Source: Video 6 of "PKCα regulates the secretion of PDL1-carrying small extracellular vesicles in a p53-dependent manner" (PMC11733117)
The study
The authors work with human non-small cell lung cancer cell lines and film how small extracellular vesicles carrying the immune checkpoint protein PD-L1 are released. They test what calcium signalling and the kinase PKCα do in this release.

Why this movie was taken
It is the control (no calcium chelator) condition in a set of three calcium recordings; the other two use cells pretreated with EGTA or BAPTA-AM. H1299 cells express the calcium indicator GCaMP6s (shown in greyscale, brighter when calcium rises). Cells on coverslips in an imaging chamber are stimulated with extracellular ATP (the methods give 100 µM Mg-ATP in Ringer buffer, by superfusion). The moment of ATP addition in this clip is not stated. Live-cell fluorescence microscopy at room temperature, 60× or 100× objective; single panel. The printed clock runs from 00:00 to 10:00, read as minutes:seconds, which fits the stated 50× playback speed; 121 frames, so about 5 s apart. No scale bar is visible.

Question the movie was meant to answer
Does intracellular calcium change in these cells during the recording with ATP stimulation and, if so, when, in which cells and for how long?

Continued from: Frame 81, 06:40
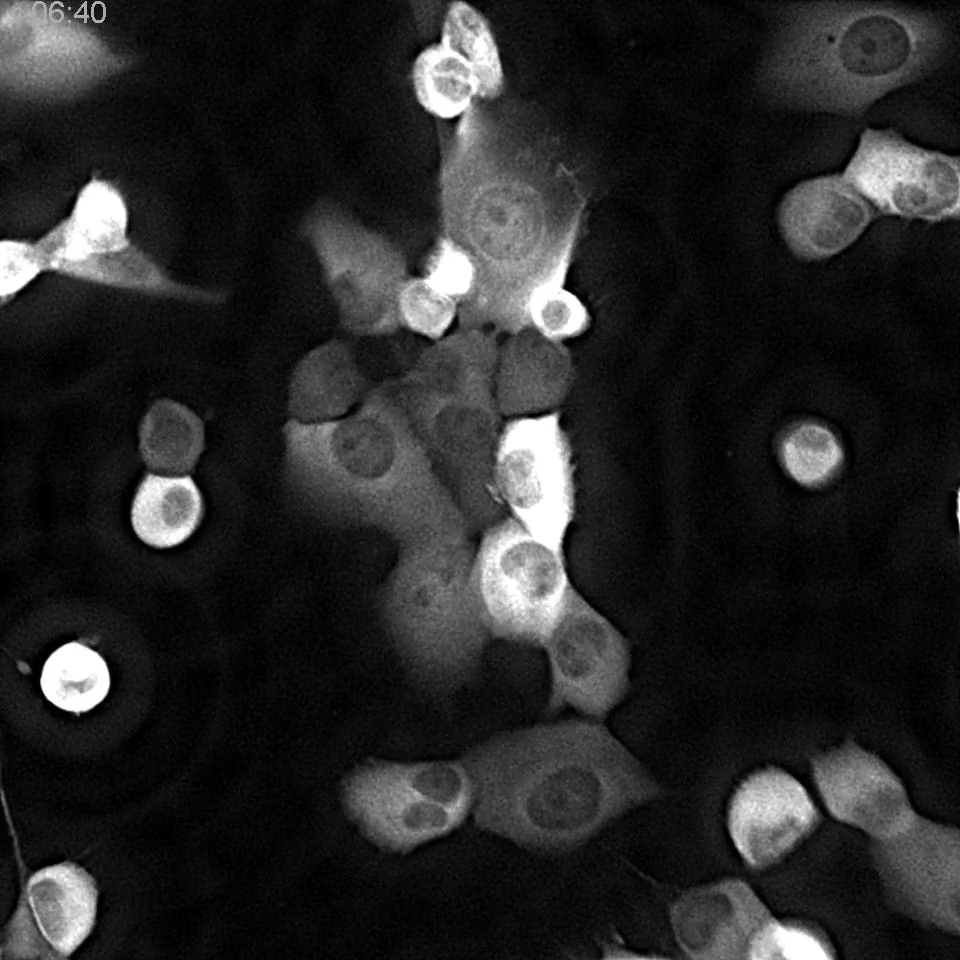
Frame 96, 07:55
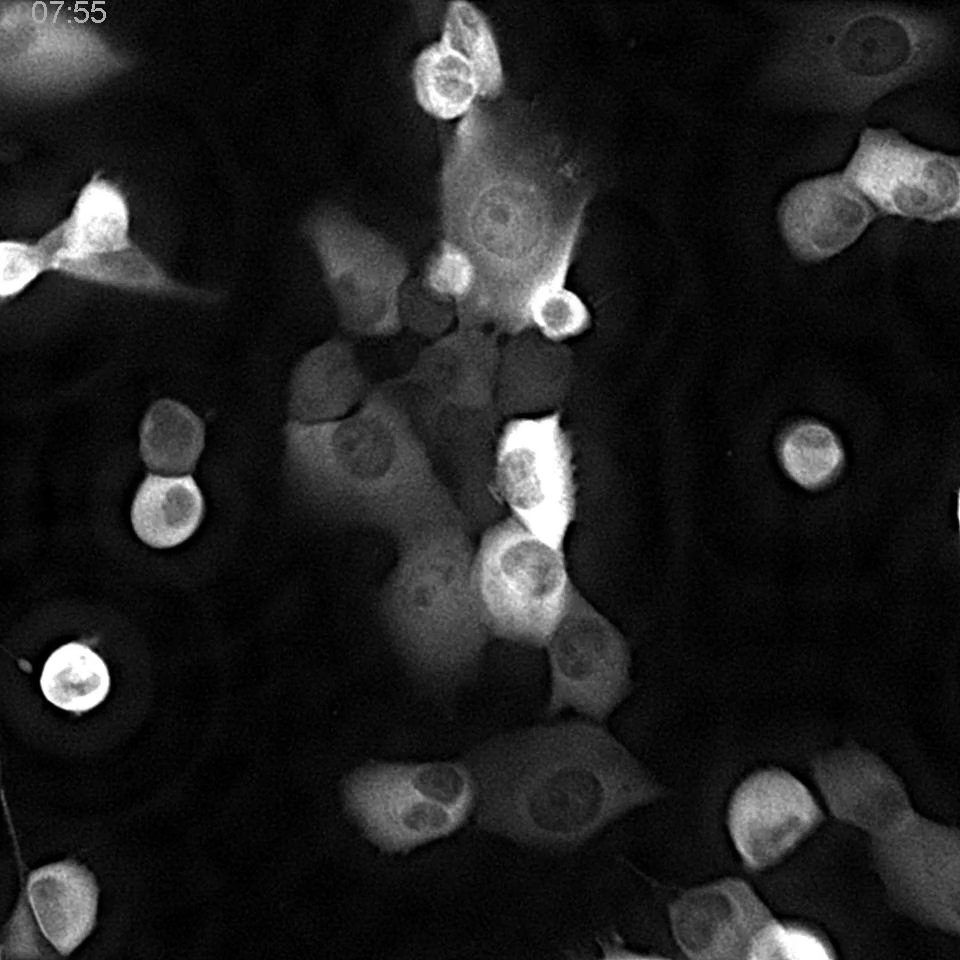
The H1299 cells now drift out of step, each cycling calcium on its own clock over a plateau that slowly sinks in much of the field. Most fall together between about 06:40 and 07:00, but they recover at different times or not at all, so this dip does not lead to a clear fourth shared rise. The two small rounded cells against the large flat cell reach a low at about 07:05, brighten again by 07:25, and fade once more, the lower one to about twice its resting level by 07:55. Repeated IP3-driven release and refilling through entry would produce this.

These two cells dip and recover roughly together, perhaps through gap junctions or similar timing. The lower-right rounded cell instead recovers around 07:30 as its neighbour fades, so contact alone does not synchronise cells, and a new bath ATP pulse is unlikely.

The brightest chain cell, the cell below it and the lone sphere stay high, consistent with continued entry, while the touching pair's lower cell sinks in ripples. The sphere's dark band persists without separating, still compatible with metaphase chromosomes.

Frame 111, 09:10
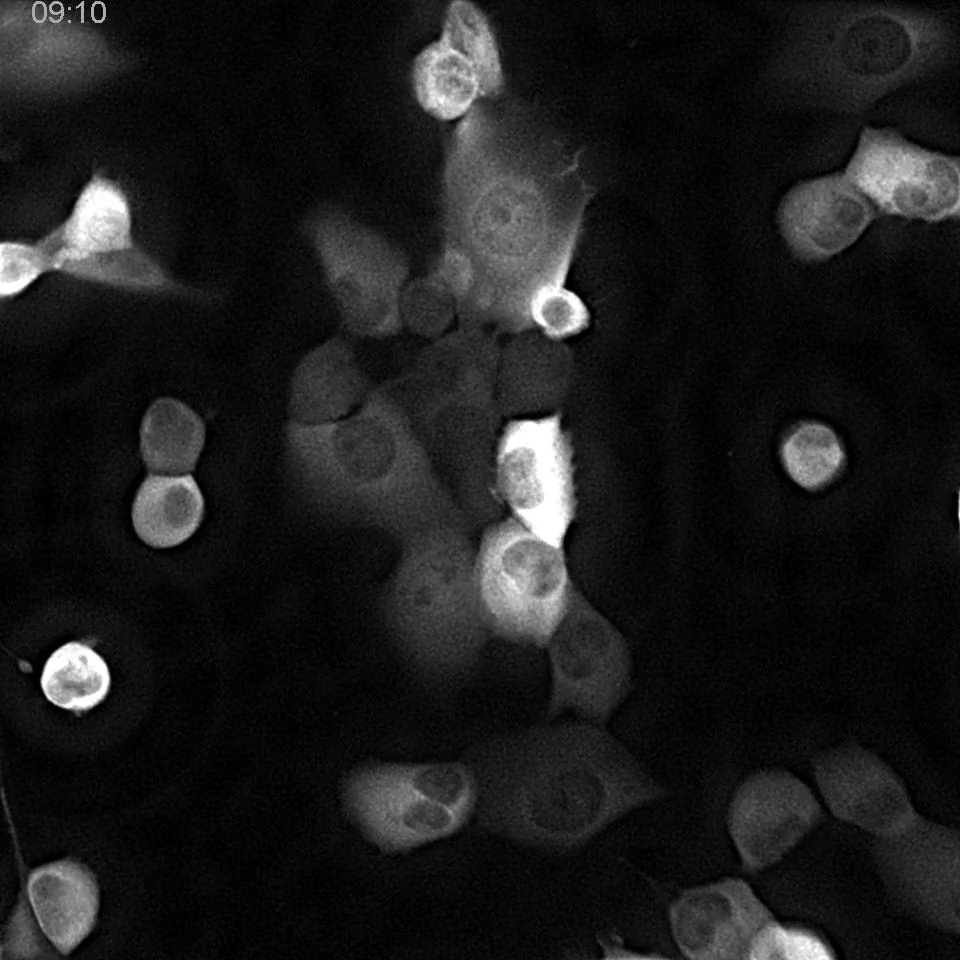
The H1299 cells keep clearing calcium at their own pace six minutes after onset, with isolated repeats rather than another shared rise. The lower-right rounded cell falls to near a third of its level, while its flatter neighbour brightens by about 08:10, stays raised past 08:30 and then fades. This reverses their opposite changes near 07:30, supporting separate cycles of release and store refilling over bath ATP or calcium passing between them.

The upper of the two small rounded cells beside the large flat cell brightens once more to about 08:05, then fades by 09:00 to roughly twice its resting level. Its partner stays low throughout, so their coupling looks loose. The touching pair's lower cell also sinks gradually, perhaps as entry wanes, though bleaching could contribute. The brightest chain cell, the cell below it and the lone sphere stay high, consistent with continued entry balanced by pumps.

Thin branched projections near the large flat cell's edge, present earlier, become clearer and change shape without a calcium rise there. They may be actin-rich protrusions being remodelled, though a focus change could add to this.

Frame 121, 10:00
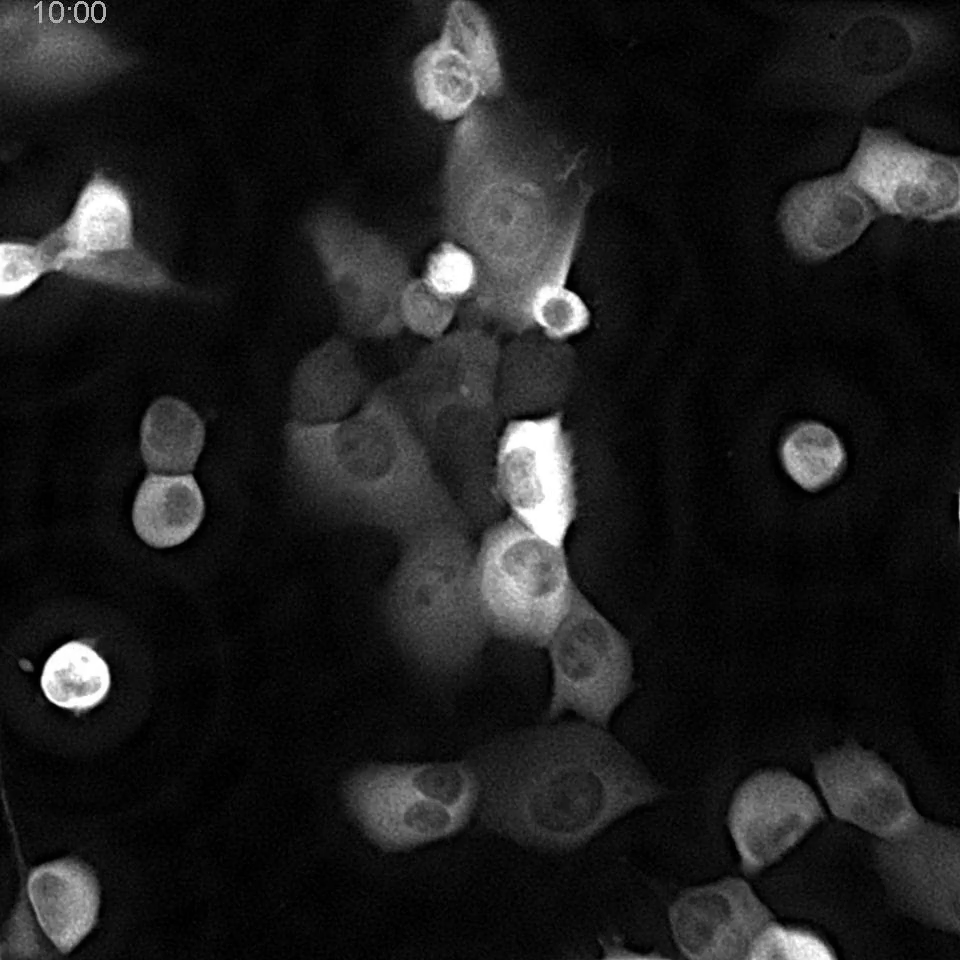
These H1299 cells are still producing fresh calcium rises at the end of the recording, seven minutes after onset. The upper of the two small rounded cells climbs from 09:10 to 09:30, pauses, then jumps to near saturation between 09:40 and 09:45. Its partner, low until then, surges in those same five seconds, and falls to about 60% of that peak by 10:00 while the upper one stays high. The slow climb belongs to one cell but the jump to both, which fits loose coupling or a shared trigger. Store depletion and receptor desensitisation were therefore not lasting in these cells.

The lower-right rounded cell doubles by 09:20, and its flatter neighbour follows more weakly. The touching pair's lower cell gives a brief rise at 09:50. The flat cell below the small pair brightens near 09:35, dims, and brightens again by 10:00, possibly a faster cycle. The brightest chain cell and lone sphere stay high.

Overall, nearly all cells respond from 03:05, most rise again around 04:15 and more weakly near 05:40, then uneven plateaus and local repeats last to the end. PKCα recruitment and vesicle release are not visible here.

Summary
These H1299 cells hold resting calcium from 00:00 to 03:00, with pumps balancing leak. Between 03:00 and 03:10 calcium rises across the field, and separated cells respond together. This fits ATP arriving through the bath and acting on P2Y receptors, P2X channels or both; the receptor and the source were not tested here. In the large flat cell the rise advances from one end behind a sharp front, suggesting a regenerative wave.

From 03:20 to 04:05 most cells clear calcium at differing rates. Between 04:10 and 04:25 most rise again, including the lone sphere, so their stores and receptors were not exhausted. A third, weaker shared rise follows at about 05:40. Afterwards the cells drift out of step: the brightest chain cell and the lone sphere stay high to 10:00, probably through calcium entry balanced by pumps, while others sink slowly or produce repeated rises. Diacylglycerol, PKCα and vesicles are not reported by GCaMP6s, so the link to PD-L1 release lies outside this movie.

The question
Yes, calcium changes, and the movie answers this clearly for timing and breadth, but only partly for cause and duration. The frames to 03:00 show baseline, 03:05 shows onset in many cells, and 03:10 shows nearly all visible cells responding. The frames from 03:20 to 04:05 show uneven clearance, 04:10 to 04:25 a second rise, and 05:25 to 05:50 a smaller third one. Some cells come near baseline within about a minute, whereas others remain raised at 10:00, nearly seven minutes after onset. Clipped signal hides true peaks and some decay, and focus drift and bleaching blur late declines. The unmarked ATP addition leaves cause inferred and latency unknown.

The chelator recordings show no field-wide rise: EGTA-pretreated cells stay essentially flat, and BAPTA-loaded cells give only a slow rise in a couple of places. In ovarian cancer cells a P2Y2 agonist still evokes its first transient without external calcium [PMC10384695], so the EGTA result points to entry in H1299, or to stores emptied by the pretreatment. It does not separate these.

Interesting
1. Shared rises recur after about 70 and then 85 seconds, weaken and lose synchrony, and include cells that touch no others. Similar intrinsic cycles started together, fluctuating ATP delivery or released ATP could explain this. I am confident the rises occur: the pair's upper cell stays steady through the third, so it is not an exposure change. Their cause is open. Tracer dye in the perfusate, apyrase and a single controlled pulse would separate these.

2. The touching pair diverges: the upper cell responds later, nearly clears by about 04:05 and stays low, while its partner rises again and remains raised for minutes. This could reflect different receptor desensitisation, store content or entry. The difference is clear; its cause is not. A ratiometric indicator, ER calcium sensor and repeat ATP pulses would test it.

3. The lone sphere may be mitotic, judging by its dark band, yet keeps high calcium. Store-operated entry is reportedly suppressed during mitosis in other cells, so a plateau would suggest another entry route or slow extrusion. Confidence in mitosis is low; at 10:00 it shows irregular dark patches. A DNA dye with calcium removal and readdition would test this.

